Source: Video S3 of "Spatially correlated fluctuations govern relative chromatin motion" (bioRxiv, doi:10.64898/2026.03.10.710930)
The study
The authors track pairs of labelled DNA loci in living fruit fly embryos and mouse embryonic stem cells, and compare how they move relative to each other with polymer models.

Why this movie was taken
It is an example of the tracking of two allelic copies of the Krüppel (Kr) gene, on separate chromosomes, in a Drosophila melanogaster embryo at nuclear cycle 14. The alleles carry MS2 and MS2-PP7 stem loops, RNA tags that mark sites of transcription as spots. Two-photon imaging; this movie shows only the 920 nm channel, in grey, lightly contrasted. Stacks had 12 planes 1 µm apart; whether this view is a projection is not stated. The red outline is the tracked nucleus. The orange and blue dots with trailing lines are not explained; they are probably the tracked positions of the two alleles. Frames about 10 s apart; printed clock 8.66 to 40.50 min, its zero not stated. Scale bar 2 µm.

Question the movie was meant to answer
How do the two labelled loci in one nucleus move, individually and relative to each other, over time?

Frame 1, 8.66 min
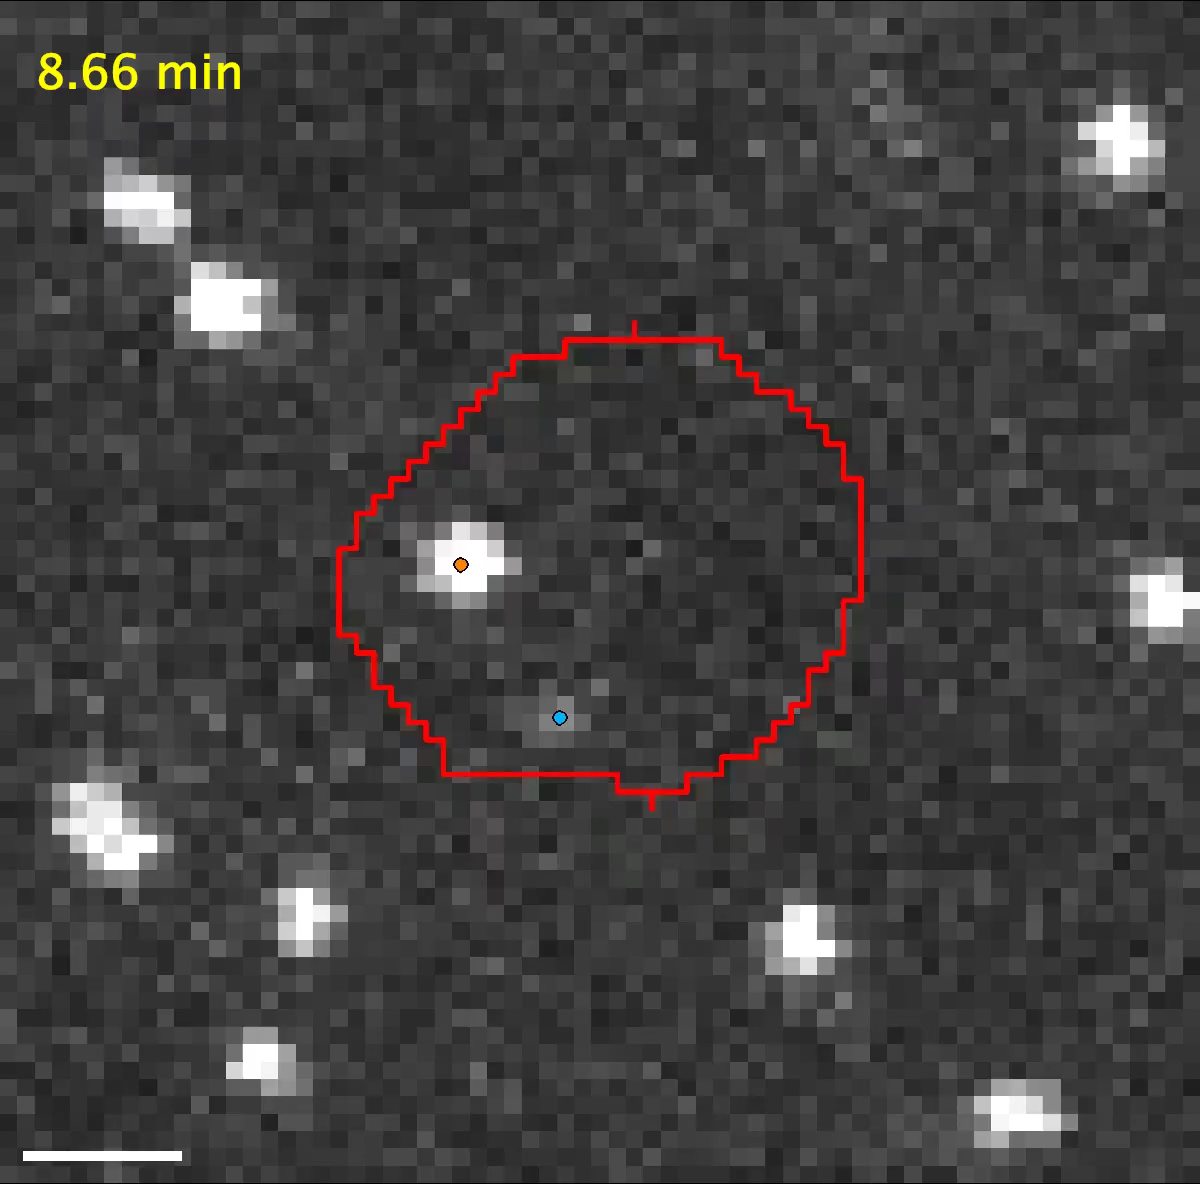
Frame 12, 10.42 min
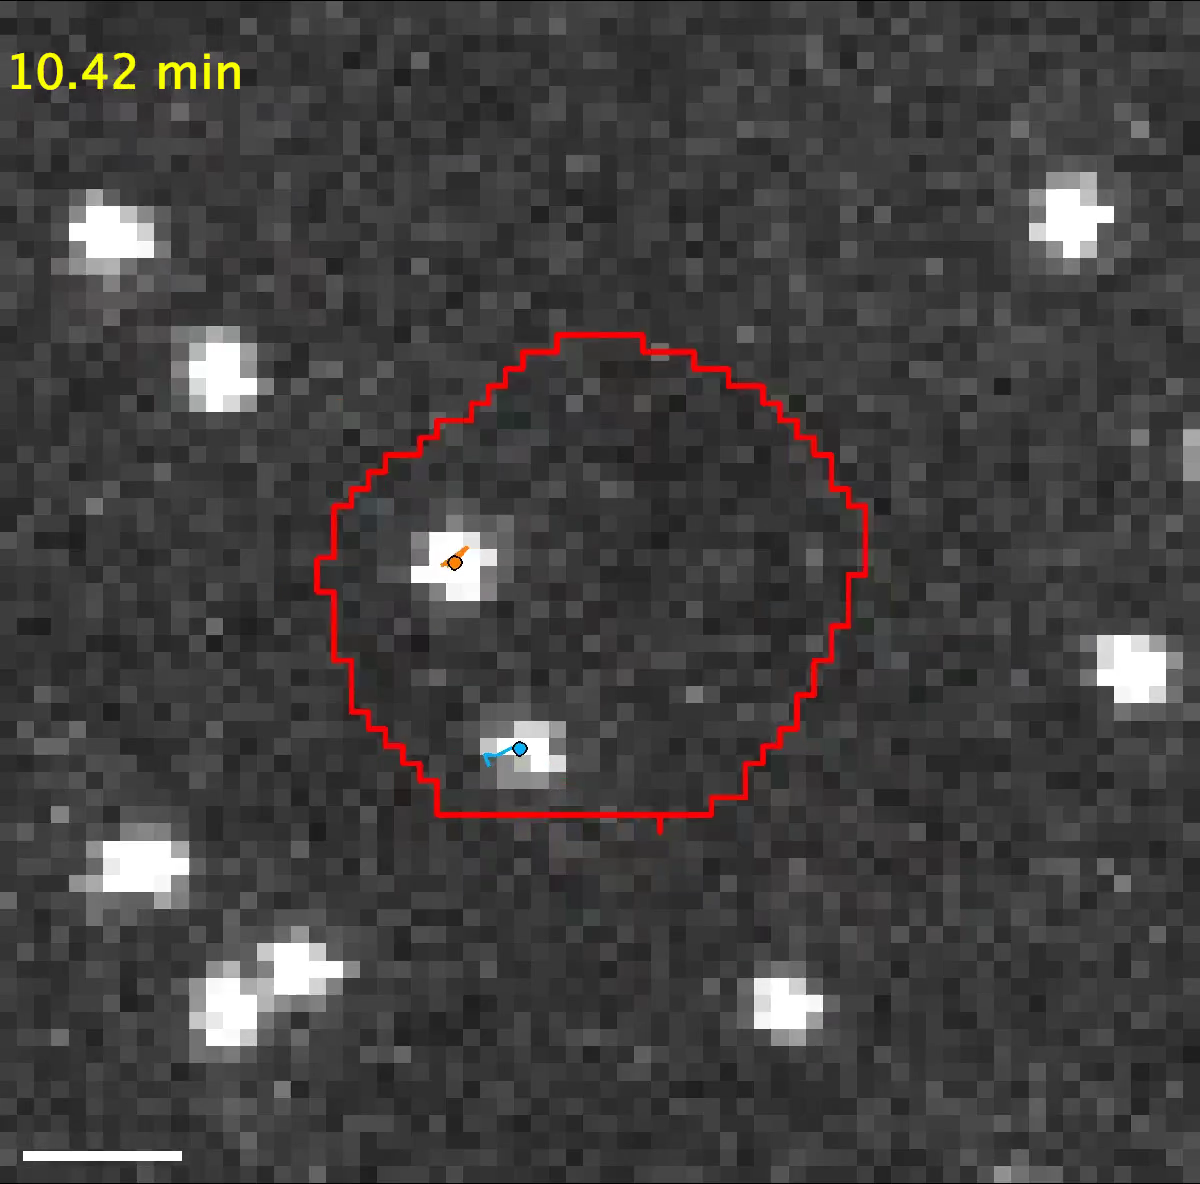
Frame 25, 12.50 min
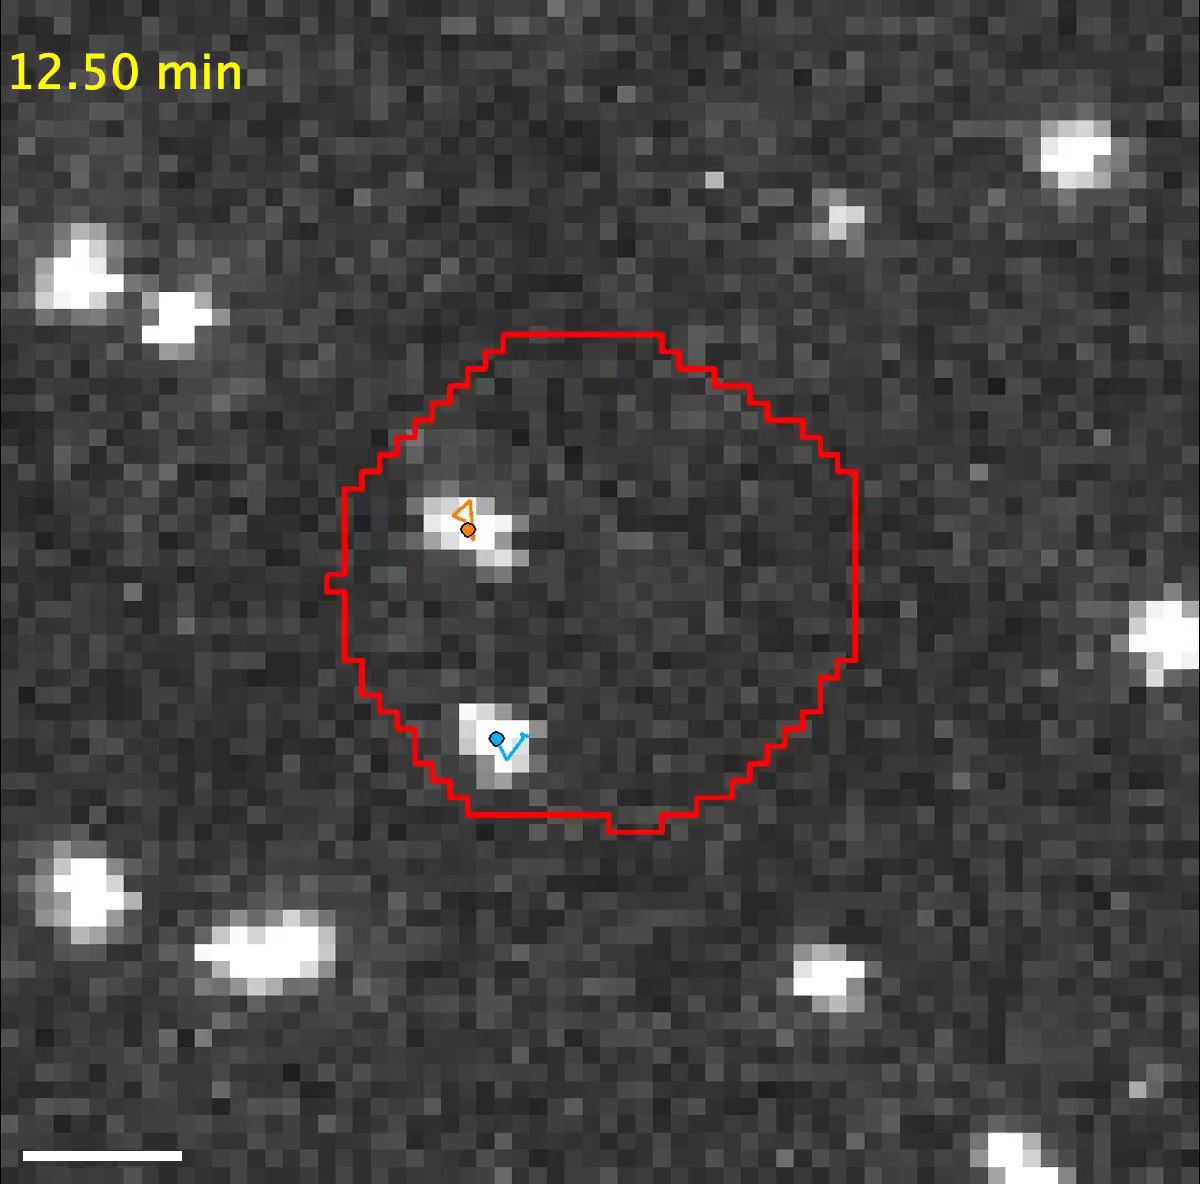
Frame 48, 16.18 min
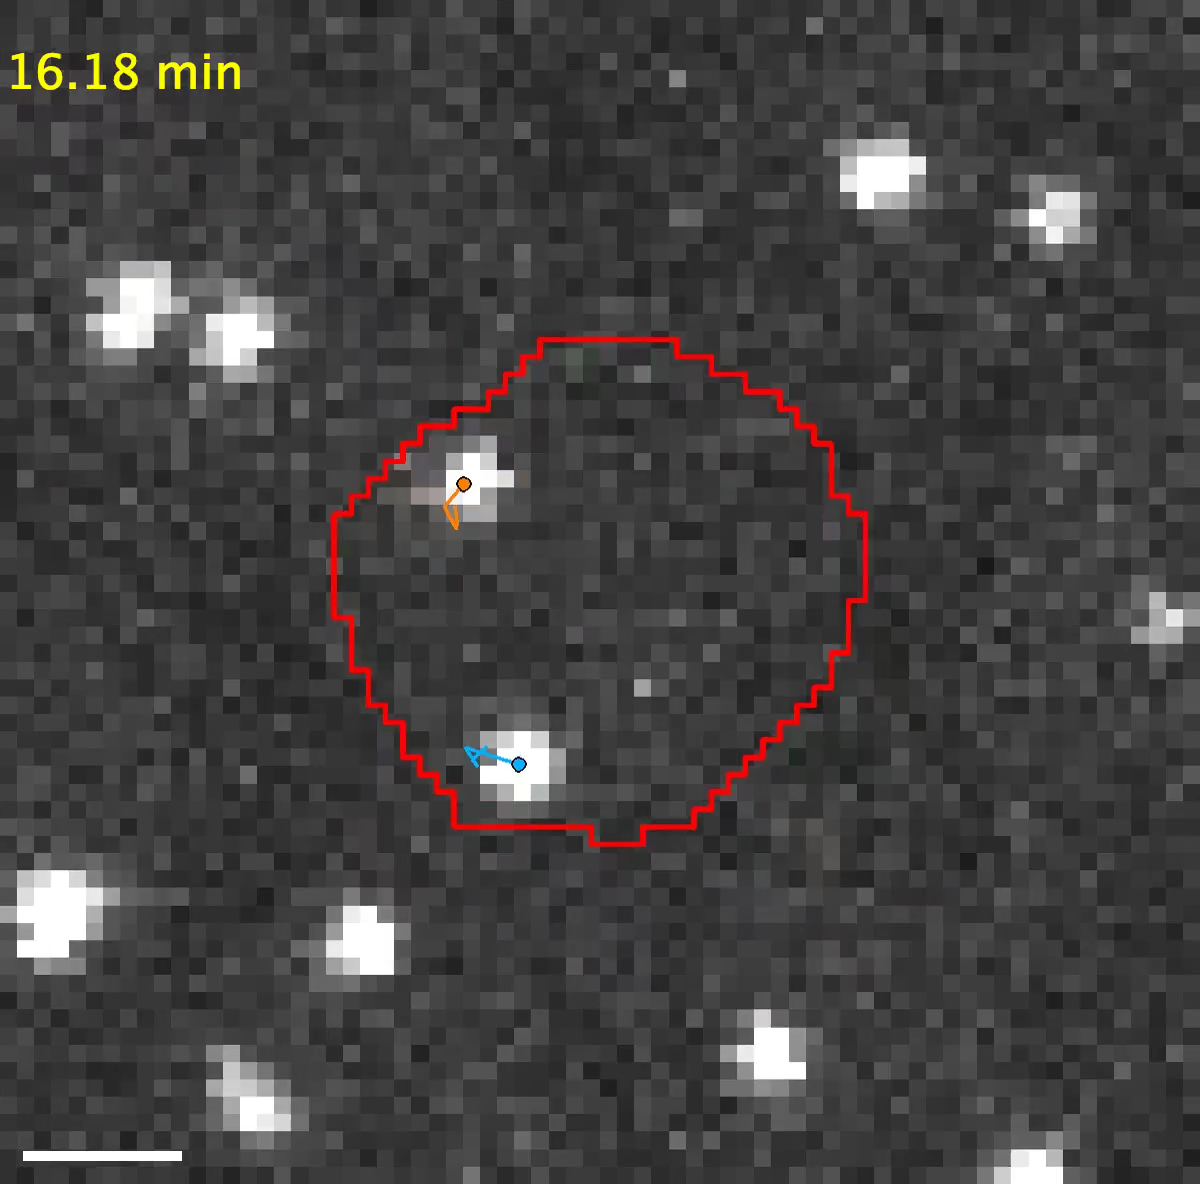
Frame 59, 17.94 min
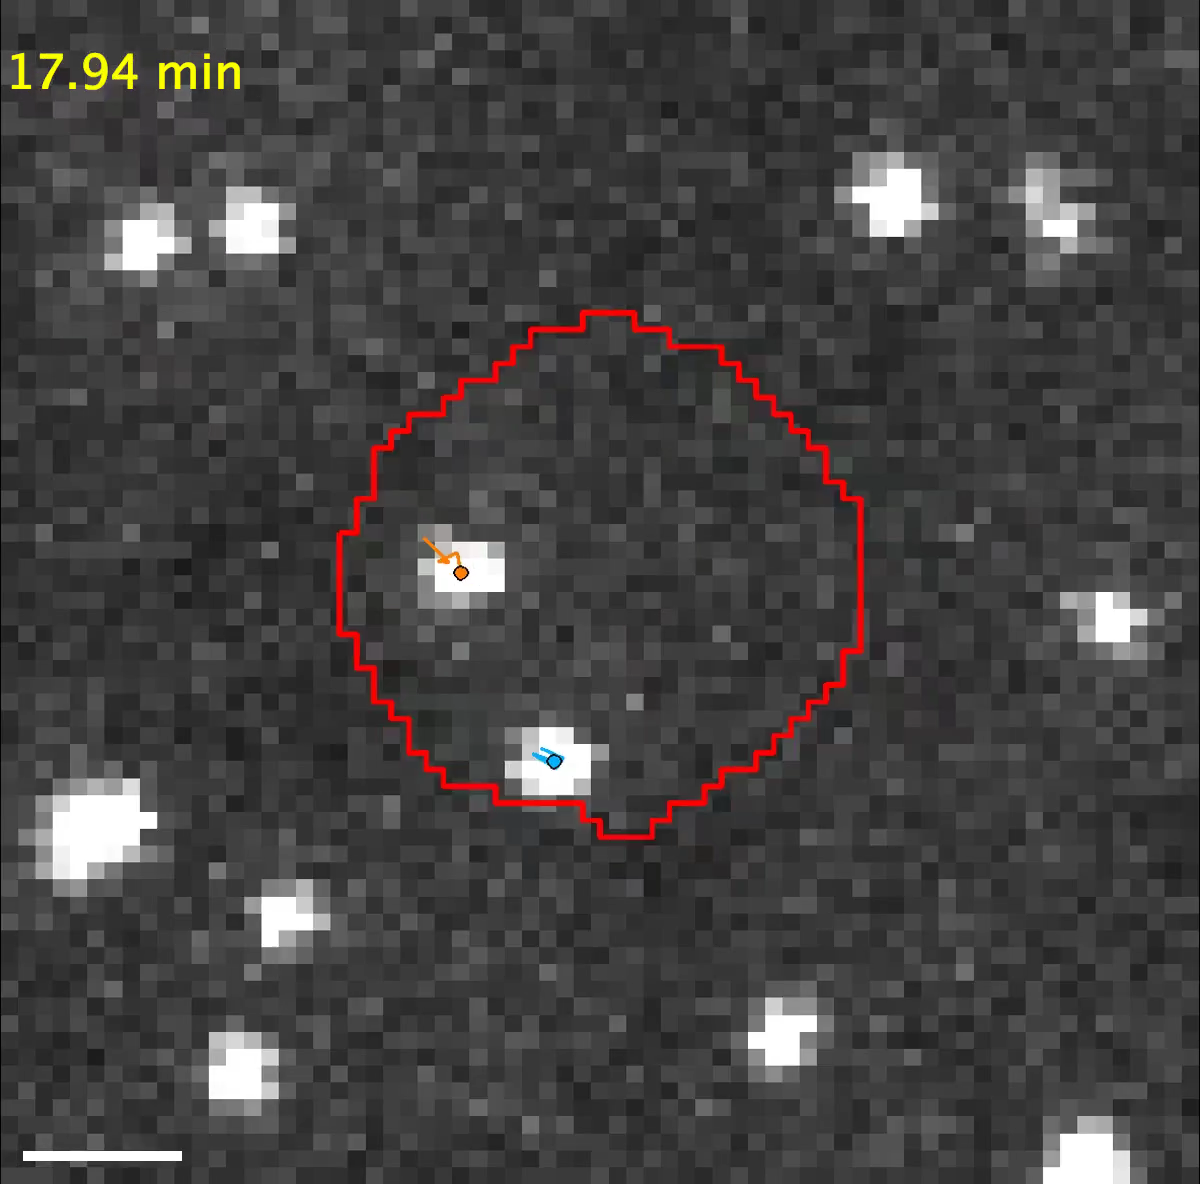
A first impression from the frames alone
Two probable Krüppel alleles stay together for the whole movie but keep reorienting and briefly come apart. Seen: one large bright spot persists for 32 min. It shows a fainter satellite lobe at 9.46 min, resolves into two sites about 1 µm apart at 28.82 min, is touching again by 28.98 min, and is notched at 34.10 min. Its long axis turns by about 90° between 28.82 and 29.46 min and again between 31.06 and 31.54 min. Established: Drosophila homologues pair in a growing share of nuclei during the first hours. Inference: this is a paired state linked by a soft, rotating tether, not rigid alignment, so 'paired' may mean bounded fluctuations up to about 1 µm with fast re-closure. The satellite at 9.46 min suggests the loosening recurs.

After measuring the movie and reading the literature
Paired Krüppel alleles jostle while staying together
In one fly-embryo nucleus the two copies of the Krüppel gene share one bright spot for at least 32 minutes; its light often splits into two lobes roughly half a micrometre apart, once nearly 1 µm, which fits the loosely held homologous-chromosome pairing already known in flies.

Flies hold homologous chromosomes side by side, and this pairing starts in the early embryo. The first reader saw one large transcription spot in a neighbouring nucleus and proposed two Krüppel alleles on a soft, rotating tether.

Three tests the tether reading needs are missing or negative. The colour of each lobe could not be separated from control noise. The turning of the lobe axis is no different from that of single-allele spots in the few frames where those split. Depth and a bead model could not be tested.

The observation itself holds, in 1 spot over 200 of 200 frames. Video S3 is a crop of Video S2 (193 of 200 frames match at the same offset, the rest within one frame), so green light and the PP7 colour could be measured. The spot resolves into two emitters in 62% of frames, median 0.59 µm apart in projection, with one peak of 0.96 µm at 28.82 min that fell to 0.56 µm in the next frame. The axis turned by 84° and 72° in the two named intervals, and nuclear rotation in the plane does not account for it.

The spot contains both alleles. Single alleles have red-to-green ratios of either 0.6-1.0 or 1.6-2.0; this spot has 1.1-1.3, as synthetic mixed overlays do. It has extra green and no partner elsewhere in its nucleus. That its lobes are the two alleles is inferred: 50 single-allele tracks split in 6.7% of 6,736 frames, and brightness-matched synthetic pairs split as often as this spot only near 0.5 µm separation.

The state recurs in the same embryo. Of 26 tracks chosen on brightness alone, 25 have mixed colour in the wide band 0.9-1.4, but only 15 in the stricter band 1.1-1.4. Thirty-two candidates lie apart from other spots. This is one recording, so there is no independent repeat.

The source paper does not describe it: frames with one detected locus are discarded and distances below 1.43 µm are not analysed, so Fig. 2h starts near 1.6 µm.

Child et al. (PMC8294847) already reported paired MS2/PP7 homologs that stay at 0.4 µm (SD 0.3), do not fully coincide and did not unpair in 38 nuclei. What remains new is an endogenous locus at faster sampling. I call it a new case of a known kind, of low interest, and a reminder that the allele data leave out the paired state.

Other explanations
1. Sister chromatids of a single allele: about 4%. Against: intermediate colour, extra green, no second spot, 6.7% splitting in single-allele spots. For: single-allele spots do split sometimes, with a persistent axis, so sisters or nascent-RNA shape may contribute to the lobes and turning even within a true pair.
2. Alleles overlapping only in projection, farther apart in depth: about 4%. For: no z data, axial FWHM 2.06 µm. Against: projected separation under 1 µm for 32 min.
3. Imaging artefact (motion between planes, saturation, compression): unlikely as the main cause, possible in single frames including 127. Fit separations near the resolution limit are biased up (synthetic 0.5 reads 0.61 µm).
4. In-plane nuclear rotation: excluded as the cause of the two turns; tilt out of plane is untested.

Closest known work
PMC8294847 (Child et al., eLife 2021; opened, passages read): paired MS2/PP7 homologous loci stay together (mean 0.4, SD 0.3 µm, n=25; interlaced control 0.2, SD 0.1), do not completely coincide, no unpairing in 38 nuclei. Same: persistent pair with bounded sub-micrometre fluctuation. Differs: UAS transgenes at 38F/53F, about 30 s frames. Left as new: the endogenous Kr locus at 10 s sampling in early NC14; an axis-turning time was absent from the passages I read but is not pair-specific here. It cites Lim et al. 2018 for generally unstable early interactions; I could not open that paper.
PMC9311490 (Deng & Lim 2022; opened, passages read): two-allele output in NC14, not pairing motion.
Listing only, not opened: PMC6776651, PMC4991795, PMC9882297.

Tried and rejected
Lobe colour test: negative. Red polarity persistence: confounded by a constant red offset in the paired spot (-0.17, -0.19 px), probably the nuclear-edge RFP gradient. A pair-specific one-minute turning time: withdrawn after; an earlier single-spot control was also higher than the pair but mixed in nearby spots. Census axis correlation resembles the pair (17 spots: 0.56, 0.49, 0.25, 0.17), so it does not discriminate either. A check's top nine tracks are clock overlay, excluded later. Track 1606 has a neighbour at 1.9 µm and is dropped. A check gave no output. No fraction of paired nuclei is given, as nuclei were not segmented.

